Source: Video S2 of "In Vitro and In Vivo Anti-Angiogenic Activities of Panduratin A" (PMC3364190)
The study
The authors test what Panduratin A (PA), a natural chalcone isolated from the plant Boesenbergia rotunda, does to cultured human endothelial cells and to blood vessels in mice and zebrafish embryos.

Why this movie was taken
It is the treated example in the zebrafish test; Video S1 is the vehicle control (0.1% DMSO). A zebrafish embryo, dechorionated at 24 h post-fertilisation (hpf), was kept in 15 µM PA for 24 h at 28.5°C, then in normal embryo medium for another 24 h, and filmed at 72 hpf with a camera on a Zeiss inverted microscope. The image is greyscale; no fluorescent marker or stain is described for the filming. Lateral view, anterior to the right. Single panel; the first and last frames show different parts of the body, so the field of view changes. The vessels of interest are the intersegmental vessels (ISVs), not labelled in the frames. No clock or scale bar; frame interval not stated; many frames are repeats (about 113 distinct of 569).

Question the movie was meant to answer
What is blood flow like in the embryo, in particular through the ISVs, after PA treatment?

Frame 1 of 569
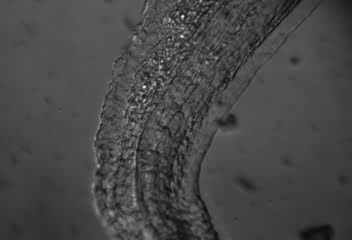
This is the trunk and tail of a 72 hpf zebrafish embryo, where a notochord of large vacuolated cells stiffens the axis and segmented muscle flanks it. In normal embryos the heart drives blood tailward through the dorsal aorta, just ventral to the notochord, and the cardinal vein returns it. ISVs sprout from the aorta at about 20–24 hpf, climb between the somites, join in a dorsal longitudinal vessel, then open lumens and carry red cells. PA was present from 24 to 48 hpf, spanning much of that growth and lumen formation, so the experiment asks whether these vessels still carry blood a day after washout. No vessel is labelled, so moving red cells must be the readout.

The body is strongly bent, whereas larvae of this age, including the vehicle control, are nearly straight. The notochord probably forms the clearer, dark-edged rod at the bend, and a thin fin fold borders the concave side. The opposite margin is ruffled, and coarse, refractile bodies lie between it and the notochord. They could be blood cells in the axial vessels, which would make that side ventral, or resident hematopoietic or unhealthy tissue. The bend suggests abnormal development, but PA cannot be blamed from one embryo. I cannot trace a continuous ISV here, and one still frame cannot show whether blood is flowing, stalled or absent.

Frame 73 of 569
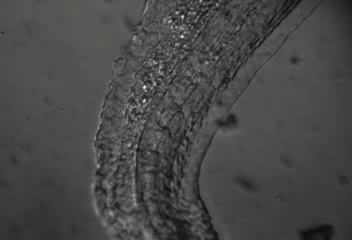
Blood cells are moving through the main axial vessels, so this embryo has circulation. Changing grains form two lanes along the notochord's convex side, which is therefore probably ventral: a narrow lane against the notochord, probably the dorsal aorta, and a broader one outside it, probably the caudal vein. The notochord edge, muscle and fin fold stay fixed, so body movement or refocusing cannot explain the change. The two lanes come together at the bend, and almost nothing moves beyond it, so the artery probably turns into the vein there rather than feeding the rest of the tail, although the far tissue could be out of focus. A few bright spots hold their place and only vary in brightness, so they are probably fixed tissue or lodged cells. Direction and speed in the axial lanes remain unknown.

One thin line of blood cells also crosses the notochord and dorsal muscle from the narrow lane, so at least one ISV is probably open. Its small dark and bright bodies jerk back and forth and creep toward the axial vessels, far more slowly than the axial cells turn over, which suggests a poorly driven vessel. Elsewhere across the muscle I see no comparable movement, which fits ISVs that are missing, unlumenised or unperfused.

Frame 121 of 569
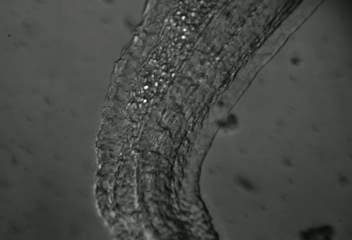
Blood cells continue to move through the axial vessels ventral to the notochord. Up to about frame 113 the grain pattern there keeps changing while the notochord edge and muscle stay put, but the cells show no traceable direction or speed. Two bright bodies hold the same positions throughout, dimming and brightening, which fits stationary cells with others passing over them. They could be blood cells lodged against the wall or, if this is the tail, residents of the caudal hematopoietic tissue, which lies between artery and vein at this age.

By frame 121 the grains look rounder and more separate, but the notochord and skin outlines change too, so this is mostly a shift in focal plane, not a surge in flow. It does show the vessel region densely filled with rounded, refractile cells, thinning toward the bend.

The single file in the one active ISV keeps creeping toward the axial vessels with small back-and-forth jerks, gaining roughly two cell widths since the first frame. Blood has therefore entered this vessel, but it oscillates more than it travels, as it might in a narrow or poorly connected ISV. No other file crosses the dorsal muscle in this view, so loss of ISV flow looks widespread but not complete.

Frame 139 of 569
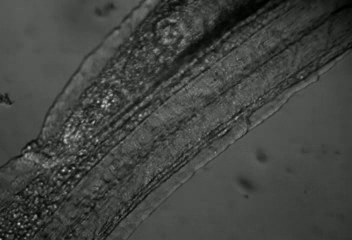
The embryo's anatomy is now clear enough to place the vessels, because the view travels headward from the tail into the trunk. The ventral fin fold is notched where a pale duct reaches the margin, probably the vent. In front of it lies a coarse, granular mass, probably hindgut and surrounding tissue, with a rounded body at its front that may be the hind end of the yolk extension. This confirms that the concave side is dorsal, and shows that the sharp bend lies in the tail while the trunk is straighter.

The dense, refractile cells seen earlier lie just behind the vent. Both the caudal vein and the caudal hematopoietic tissue normally occupy this region, so moving blood and resident cells are probably mixed there. In the trunk, the axial vessels probably form the narrow granular strip between gut and notochord.

The travelling view and refocusing prevent a flow reading here, since each stop so far gives a single distinct image. No ISV is identifiable across the dorsal muscle, but that does not yet show non-perfusion.

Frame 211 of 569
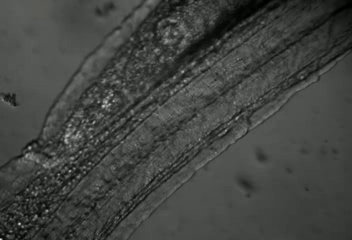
Blood is circulating through the axial vessels along both the anterior tail and the trunk. With the view now holding still, the refractile cells behind the vent take up a new arrangement at each moment, and so do those in the narrow strip between gut and notochord. The yolk and gut granules beside them, equally bright and grainy, keep the same pattern, so refocusing or body movement cannot easily explain the change. The moving cells occupy two parallel lanes, probably the dorsal aorta against the notochord and the cardinal vein ventral to it. The venous lane is broad behind the vent and narrows past it into the trunk. Between the lanes just behind the vent, some bright bodies keep their places, which fits resident cells of the hematopoietic tissue or lodged blood cells. Cell direction and speed in the lanes still cannot be traced.

Just behind the vent, small dark bodies appear at changing points along a thin arc that leaves the aortic lane and crosses dorsally, so a second ISV, one to two segments headward of the one seen in the tail, probably carries sparse blood cells. In front of the vent the notochord and dorsal muscle show no such line. With axial flow present, lack of perfusion there looks more like a local vessel problem than a stopped heart, although ISVs outside this focal plane could be missed.

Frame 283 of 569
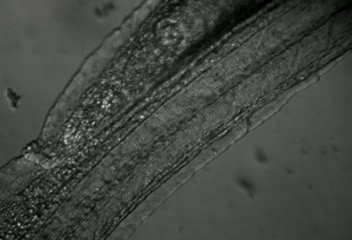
Blood keeps circulating through the axial vessels, with no sign that it stalls or that the vessels empty. Behind the vent, the refractile blood cells form a new pattern each time, while the yolk and gut granules and the gut's end at the vent hold theirs. Cell density in the broad caudal band stays about the same, so cells probably leave as fast as they arrive. In the trunk, cells appear at changing places in two lanes beneath the notochord, probably aorta and cardinal vein, separated by a quiet line, but I cannot assign flow direction to either.

The thin ISV just behind the vent still carries blood cells one at a time. Small dark bodies step away from the aorta along it, advance, pause for several views and advance again, so this vessel is probably arterial but poorly driven. In front of the vent, the dorsal muscle and the line where the dorsal longitudinal vessel should run show no comparable turnover. In the vehicle control, by contrast, cells stream through an ISV at nearly every segment and along the dorsal vessel. This longer steady view therefore strengthens the case that most ISVs here carry little or no blood despite a working axial supply. It cannot separate missing vessels from closed ones, and sparse cells could pass unseen.

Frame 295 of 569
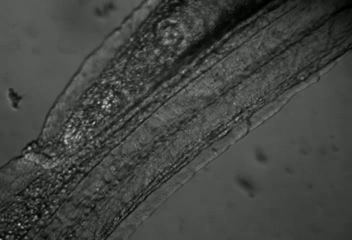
Blood is still moving through the axial vessels, and the flow pattern has not visibly changed. In the trunk strip beneath the notochord, the brightest cell has gone by the next distinct view. Only fainter grains remain there at the end, probably because few bright cells happen to be passing in focus, since the strip still looks filled.

Just behind the vent, a couple of bright cells keep their places over the shortest step while fainter neighbours rearrange, and the pattern is different by the end. Some cells there are therefore probably slow or briefly held against the wall, as might happen in the wide, low-pressure caudal vein, although resident hematopoietic cells are also possible.

In the ISV just behind the vent, a dark cell lies at a different point by the next view, so sparse passage there probably continues. The notochord, the dorsal muscle in front of the vent and the yolk granules hold their patterns, so the evidence that most trunk ISVs are poorly perfused stands without becoming stronger.

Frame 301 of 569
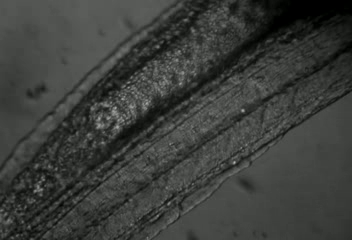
The view moves headward along the trunk and then settles, so the new picture is a different stretch of the same embryo, not a change in its circulation. The yolk extension probably forms the finely granular, cross-banded cylinder with a rounded hind end, now fully visible. Granular tissue continues from that end toward the vent, which is more likely hindgut and its surroundings.

The axial vessels probably still run beneath the notochord as the narrow strip, but this stop gives only one distinct image, so flow cannot be read here.

In the dorsal muscle, a few faint oblique lines appear, which could be boundaries between muscle segments or ISVs running along them. Single bright spots lie at the notochord's dorsal edge and near the back. They could be blood cells, stalled or passing, but skin or pigment cells are equally possible, so ISV perfusion remains undemonstrated.

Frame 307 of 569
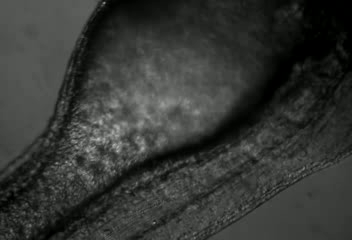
The view has travelled farther headward, to where the yolk extension widens into the main yolk sac, so the new shape reflects anatomy, not growth or swelling. The yolk sac is the embryo's maternal nutrient store, and its bulk settles the orientation: the yolk lies ventral and the muscle-bearing trunk dorsal. In zebrafish of this age, returning venous blood normally crosses the yolk surface in the common cardinal veins on its way to the heart, but no such stream can be picked out through this thick, out-of-focus mass, and the heart is not identifiable.

This stop also gives only one distinct image, so it says nothing about whether blood is flowing. A bright spot at the notochord's dorsal edge is probably the one seen in the previous view; its persistence favours a fixed or lodged cell over a circulating one. No ISV is traceable here, so perfusion of the anterior ISVs remains unknown.

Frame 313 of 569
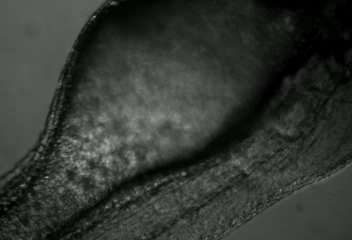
The axial vessels of the anterior trunk probably still contain blood cells: a row of small, rounded, refractile bodies now stands out in the narrow strip between yolk and notochord, where the dorsal aorta and cardinal vein run. The view has shifted slightly and the focal plane has changed, softening the yolk grains and sharpening this strip and the lengthwise muscle striations. The cells have therefore most likely come into focus rather than just arrived. The last two frames look almost identical and may be repeats, so the bodies' fixed positions cannot tell us whether they are flowing or lodged.

The strip looked emptier at the previous focal level, which shows how easily blood cells can be missed out of plane and weakens any reading of absence. Dorsally, one faint transverse line leaves the notochord's edge. It could be a muscle-segment boundary or an ISV, but I see no file of cells in it, so anterior ISV perfusion remains undemonstrated.

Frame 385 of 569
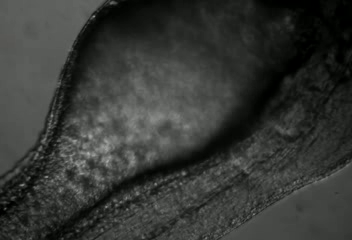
Blood is flowing through the axial vessels of the anterior trunk. With the view now steady, the small refractile cells between yolk and notochord form a different pattern from one moment to the next, in two lanes that are probably aorta and cardinal vein, while the neighbouring yolk grains, notochord edge and muscle striations hold theirs. This helps settle the last note's uncertainty: most of these cells are moving rather than lodged, although I cannot trace their direction or speed.

Toward the head, the strongest change is a dark body that appears beyond the pectoral-fin region at about frame 355 and drifts tailward and onto the dorsal edge of the yolk by frame 385, fading and blurring on the way. It crosses tissue boundaries and is far larger than a blood cell, so it is probably an object outside the embryo, not a beating heart. Fainter turnover remains in the tissue there, probably blood in the veins that gather beside the yolk.

Dorsally, the faint transverse line persists without cells passing along it. That favours a muscle-segment boundary or an unperfused ISV, but sparse or out-of-focus flow remains possible.

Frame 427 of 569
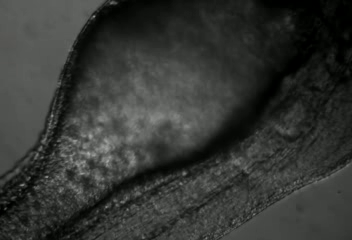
Blood is probably still flowing through the anterior axial vessels: the finer refractile cells between yolk and notochord keep changing pattern while the muscle striations hold theirs. The brightest body in that strip, however, keeps its place at every sampled moment. It is probably a lodged cell or fixed tissue beside the flow, so the bright row overstates how many cells are circulating.

The largest change is a blurred, dark body that emerges from the dorsal edge of the yolk, drifts tailward across it, then shifts partly back toward the trunk. The yolk grains beneath keep their pattern, so the yolk itself is not contracting. The body's large size and reversing path do not suit a blood cell in a vessel; it is probably an out-of-focus particle or swimming microbe outside the embryo.

Dorsally, the faint transverse line persists, with no cells seen passing along it. The case for an unperfused ISV is unchanged.

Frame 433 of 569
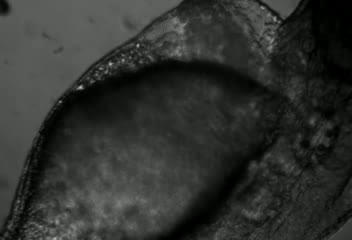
The view has travelled headward again, bringing in the front of the yolk sac and the heart region, so the new picture reflects a new stretch of anatomy, not a change in the circulation. A crowd of small, rounded, refractile bodies fills a wedge between the yolk and the overlying skin. These are probably blood cells in the inflow path, where the common cardinal vein normally brings venous blood across the yolk to the heart. The pale, membrane-bordered space just ahead is probably the pericardial cavity, and the greyer mass inside it may be a heart chamber.

This stop gives only one distinct image, so the blood could be flowing or pooled, and a heartbeat cannot be judged.

The dark spots near the head may be otoliths or pigment cells. ISVs are not assessable here.

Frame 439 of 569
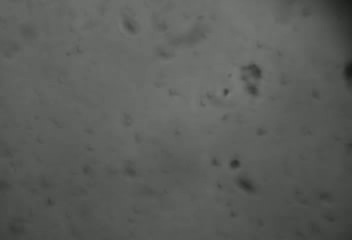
The embryo's circulation cannot be read here, because the embryo has left the view and only the surrounding medium remains. The heart region and yolk give way between one distinct view and the next to scattered specks and clumps. The pattern of specks differs from the one beside the yolk earlier, so the stage was probably moved to a new area. An escape swim that stirred the medium is possible, but no body movement was captured. The blurred dark shape at one corner is too indistinct to identify as part of this embryo.

The particles hold their places over the last short step, but those views may be repeats. They are probably debris, shed material or microbes, and nothing marks them as blood cells lost from a vessel. Finding so much loose material outside the embryo modestly supports reading the drifting body at frame 427 as external. The evidence on inflow to the heart and on ISV perfusion is unchanged.

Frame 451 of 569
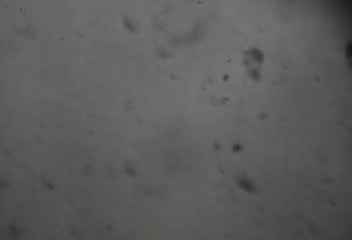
The circulation remains unreadable because the embryo is still out of view, so this interval adds nothing about heart function, axial flow or ISV perfusion.

The particles now separate into two groups. The clump, the small round bodies and the dark shape at the edge of the view mostly shift together in the same direction, which fits stage movement or a shared drift of the medium. It does not suggest cells swimming independently or blood cells carried in a vessel. Several blurred specks stay exactly in place as the others shift, so they probably lie in the microscope's optical path.

This corrects my last note: not all of these particles are loose material around the embryo, so they give less support for reading the drifting body at frame 427 as external, although its reversing path still favours that. The movable particles are probably debris, shed material or microbes, and nothing links them to PA toxicity.

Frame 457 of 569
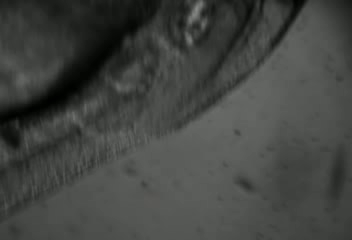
The embryo is back in view, now at the junction of trunk and head. The dark-edged, rounded mass is probably the yolk sac, whose thick curved surface refracts the light. Striated trunk muscle runs along the dorsal margin and gives way to smoother tissue, probably hindbrain, as the outline curves around the head. An oval, ring-bordered structure holding bright, refractile material may be the ear vesicle with its otoliths; a second, fainter oval closer to the trunk could be the pectoral fin bud, but neither identity is certain.

The bright patches between yolk and muscle lie where the anterior axial vessels or gut should run. They keep the same pattern over the one short step, but these views are nearly identical and may be repeats, so they cannot show whether blood is flowing or stalled. Neither a beating heart nor an ISV can be identified.

Some specks beside the embryo keep the positions they had when it was absent, supporting the optical-path explanation.

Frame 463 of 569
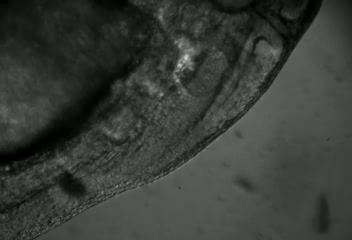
The head and anterior trunk come into sharper focus after a small shift of the view, so the finer detail is not a change in physiology. The bright material near the ear now looks like an irregular granular patch beside a smooth oval, not two discrete otoliths. The oval may be the ear vesicle, but my otolith label was probably wrong. Dorsally, a curved fold beside a pale space probably marks a hindbrain ventricle or brain boundary, and fine oblique striations behind the head are probably fibres of the first muscle segments.

A dark body overlying the trunk has moved headward relative to the yolk and the possible fin bud. It therefore is not embryonic pigment or a lodged blood cell, and this strengthens the reading of the similar body at frame 427 as an external particle or swimming microbe.

The brief near-identical views after refocusing show no readable heartbeat or blood flow, and no ISV can be traced, so the perfusion evidence is unchanged.

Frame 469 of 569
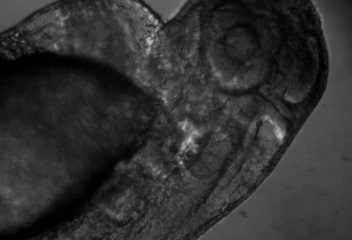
The view has moved headward to take in the head, so this is new anatomy, not a change in the circulation. The eye, with its round lens, now fixes the layout: the oval behind it, beside the hindbrain, sits where the ear vesicle belongs, which strengthens that reading, and the pale dorsal fold is probably the front of the hindbrain near its border with the midbrain.

The bulge between the yolk and the underside of the head is probably the pericardium, and the greyer area inside it may hold the heart. Small refractile cells crowd the yolk edge beside it, supporting the venous inflow path inferred at frame 433. The last two views are nearly identical and may be repeats, so heartbeat and inflow cannot be judged.

The retina is still translucent, although at 72 hpf it is normally densely pigmented. The vehicle control has dark pigment cells along its back and this embryo shows none, so a shared pigment-blocking medium or pale strain is less likely. Developmental delay could explain it, and so could PA itself, which lowers tyrosinase activity and melanin formation in melanoma cells (PMC12072697). ISVs lie outside this view.

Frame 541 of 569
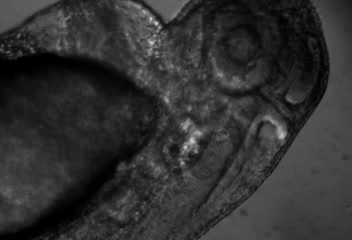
The heart is probably beating. With the view now steady, pale curved edges in the grey mass inside the pericardial bulge change place and shape each time, as chamber walls would. The pericardial outline and yolk edge stay put, so body movement cannot explain this, and it continues after the focus settles at about frame 505. A large dark patch that moves from the yolk side toward the outer wall over the last views is better read as a drifting body outside the embryo, like the ones seen earlier, than as a filling chamber. Sparse sampling prevents a rate, and atrium cannot be told from ventricle.

The refractile cells crowding the yolk edge behind the heart also rearrange, so they are probably venous blood moving toward it rather than a stagnant pool. That answers the question left open at frames 433 and 469. Narrow lines of changing grains also run from the heart region behind the eye and past the ear toward the trunk, with a side branch toward the yolk, so vessels of the head and the veins draining it probably carry blood too. A working pump and perfused head vessels fit the axial flow seen earlier, so poor ISV perfusion would be a local vessel problem.

Dark spots beside the bright patch near the ear emerge gradually while the brain outlines sharpen, which suggests a focus shift rather than bleeding or new pigment.

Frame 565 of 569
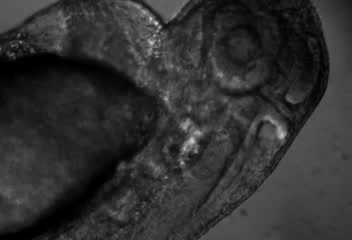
The heart probably keeps contracting to the end of the movie, since the pale curved edges inside the pericardial bulge shift each time while the head and yolk stay still. The dark patch near the outer wall at frame 561 and nearer the yolk at frame 565 is not good evidence for filling, because it follows one continuous path: out to the pericardial wall by frame 547, along it, then back over the bulge to the yolk edge. A single drifting or swimming object outside the embryo explains that better than blood moving between chambers. The frames are too widely spaced to order the phases of the beat or give a rate. The refractile cells at the yolk edge also keep rearranging, so venous return probably continues.

The pale space between these cells and the heart may be pericardial fluid; mild oedema would need a matching view of a control heart to judge.

With the pump, inflow, head vessels and axial vessels all apparently working, the loss of flow in most ISVs points to a local defect. The two ISVs that do carry cells show that the defect is incomplete. The movie cannot show whether the silent vessels are missing, closed or simply out of focus, nor that PA is the cause.

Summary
At 72 hpf, a zebrafish heart normally sends blood through the dorsal aorta, and the cardinal veins return it. ISVs branch from these vessels to supply the trunk muscle. With no clock, only frame numbers give the order. In the bent tail (frames 1–121), blood cells moved in two lanes, probably aorta and caudal vein, which met at the bend; almost nothing moved beyond it. One ISV there held a single file of cells that jerked back and forth and crept toward the axial vessels. Around the vent (139–295), both lanes kept moving, some cells between them stayed put, and a second ISV just behind the vent passed sparse cells one at a time, away from the aorta. Flow continued above the yolk sac (313–427), beside at least one fixed bright body, with no moving file in the dorsal muscle. The embryo was out of view at 439–451. In the head region (469–565), the heart wall probably moved with each beat, cells at the yolk edge rearranged as venous return, and thin lines of cells moved through head vessels. A large dark body crossing the yolk and heart was probably outside the embryo.

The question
The movie answers this largely, though for one embryo. Blood circulates through the axial vessels (1–121, 139–295 and 313–427), probably driven by a beating heart (541–565). ISV flow is sparse: only two vessels showed moving cells, one creeping in the tail (1–121) and one with intermittent single cells behind the vent (139–295). No other ISV showed flow in the steady views. In the vehicle control, Video S1, cells stream through an ISV at nearly every segment and along the dorsal longitudinal vessel, so the near-absence here is not simply a limit of this kind of filming. A stopped heart is an unlikely cause. The movie cannot separate missing, closed, unperfused and out-of-focus ISVs, and sparse cells could be missed. Direction and speed in the axial vessels could not be traced. One treated and one control embryo cannot prove that PA is responsible.

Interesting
The tail bends sharply toward the back, and the axial loop appears to close at the bend (1–121), whereas the control is straight. Disturbed axis growth, kinked or regressed vessels, late dechorionation or PA toxicity could explain this; the tissue beyond the bend may also be out of focus. Scoring curvature, loop length and cell death across doses, with vehicle siblings, would test this.

The two ISVs that hold cells differ: one oscillates and creeps toward the axial vessels, the other passes cells away from the aorta (1–295). They may be a venous and an arterial ISV, since normal trunks have about equal numbers of each (PMC6737902), or vessels with narrow or incomplete connections. I am fairly sure of the movement and unsure of the cause. High-speed imaging of gata1:dsRed; kdrl:GFP embryos would show which ISVs exist, and microangiography which are open.

The retina looks translucent at 469–565 and no pigment cells are evident, whereas the control's back is pigmented. Developmental delay could also retard ISVs, but PA lowers tyrosinase activity in melanoma cells (PMC12072697) and might simply block pigment. Staging siblings by head–trunk angle and measuring melanin would separate these.

